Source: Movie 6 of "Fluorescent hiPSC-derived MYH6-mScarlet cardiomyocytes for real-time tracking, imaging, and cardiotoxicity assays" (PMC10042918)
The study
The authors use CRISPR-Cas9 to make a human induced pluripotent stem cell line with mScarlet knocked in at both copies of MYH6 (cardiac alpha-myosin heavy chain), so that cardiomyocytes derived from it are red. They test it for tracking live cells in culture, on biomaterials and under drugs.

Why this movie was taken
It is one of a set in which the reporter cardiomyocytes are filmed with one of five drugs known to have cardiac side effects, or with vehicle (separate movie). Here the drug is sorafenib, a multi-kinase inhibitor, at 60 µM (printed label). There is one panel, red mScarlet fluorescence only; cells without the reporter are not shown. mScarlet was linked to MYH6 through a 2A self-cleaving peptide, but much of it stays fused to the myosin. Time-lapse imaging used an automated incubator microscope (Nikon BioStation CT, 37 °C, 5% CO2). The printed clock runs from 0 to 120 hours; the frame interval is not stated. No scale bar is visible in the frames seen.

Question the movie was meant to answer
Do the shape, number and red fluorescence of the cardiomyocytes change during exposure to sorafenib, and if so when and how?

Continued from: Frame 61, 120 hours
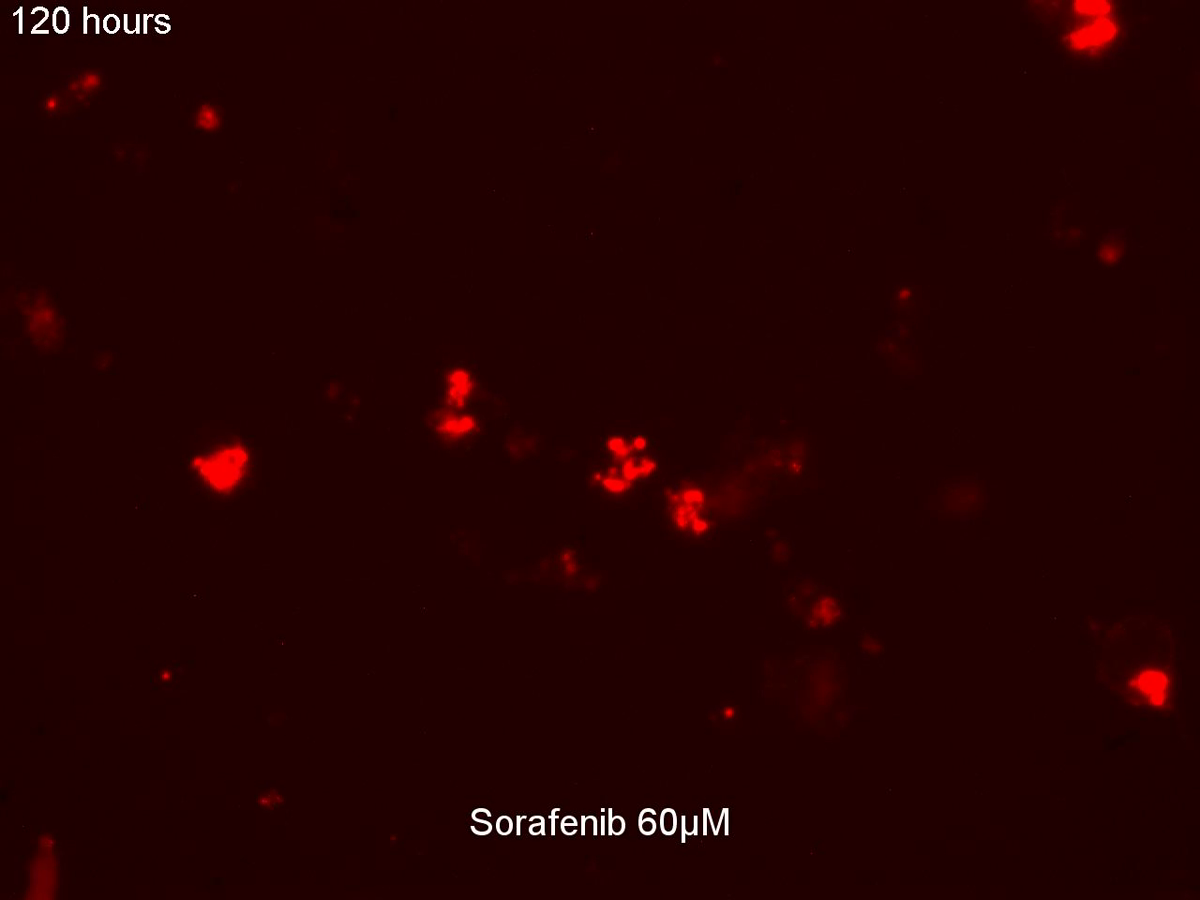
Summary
Human stem cell-derived cardiomyocytes report MYH6 activity with a long-lived mScarlet, partly soluble and partly fused to myosin, so shape and reporter report different things. Through the first day most attached cells kept diffuse mScarlet and remodelled, retracting, re-anchoring and stretching between adhesions, which requires working actin and ATP; one large dim cell vanished by 12 hours. From 24 to 48 hours contraction came to dominate: cells thinned into arms, arcs and columns, then gathered cytoplasm into thick, bright bodies, and the vacuolated cell drew its margins into thin processes. The small upper cell collapsed between 44 and 48 hours. The group broke into fragments and beads between 52 and 56 hours, the vacuolated cell lost its rim between 60 and 64, the rest of the group's thick body collapsed between 68 and 72, and the lone cell between 72 and 76 (a new image comes only every four hours). From then to 120 hours the followed cells were nearly inert remains. Sorafenib, probably through mitochondrial and kinase inhibition, could drive this contraction and apoptosis-like death. In H9c2 cells it depletes ATP and, at 50 µM in glucose medium, activates caspase 3/7 (PMC8878993), but neither mechanism was measured here.

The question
Yes for shape and number: spread cells at 0 and 16 hours are thin and tensed at 32, and compact or beaded by 76, with little later change by 120. Few, if any, clearly spread cardiomyocytes remain among those followed; a cell at the field corner extends and withdraws after 104 hours and may be alive. Fluorescence changes less simply. The area covered by bright reporter falls by about 72%, nearly all of it by 76 hours, yet the compact remains keep over 90% of their signal from 76 to 120, so brightness does not report viability; saturation limits exact measurement. In the vehicle movie the corresponding area changes by about 2% over 120 hours. Its central cells also draw in during the first 32 hours, but no spread group breaks up. Early contraction is therefore not specific to the drug, while the progressive shrinkage and later collapse probably are. The answer stays limited by one field per condition, no death marker and no view of reporter-negative cells.

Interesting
First, the vacuolated cell loses its bright rim by 64 hours while a smaller clump persists to 120, and over the same four hours a dim piece of the central group fades to a ghost. Soluble mScarlet may leak while aggregated, lysosomal or myosin-bound protein stays. I am moderately confident of two pools, less so of their identity; photobleaching recovery, a membrane-impermeant dye and myosin or lysosome staining would test it.

Second, death is staggered and abrupt, from 12 to about 76 hours, even between neighbours. Cells may cross an energy threshold at different times. In other stem cell-derived cardiomyocytes, sorafenib at up to 10 µM slightly raised ATP at day 1 and lowered it by day 5 (PMC10108821), so delayed energy loss is plausible; ER stress and ferroptosis are alternatives. The timing is clear, the cause a guess; single-cell imaging of mitochondrial potential, ATP and caspase activity, with vehicle and several doses, would test it.

Third, the lone cell enlarges its footprint by about a quarter to 28 hours, then still extends a new point by 40 and a two-tipped foot by 48, while others contract. It may keep enough energy for motility until late, although passive stretching is possible. Confidence is low to moderate; live actin and adhesion markers, with and without blebbistatin, would help.

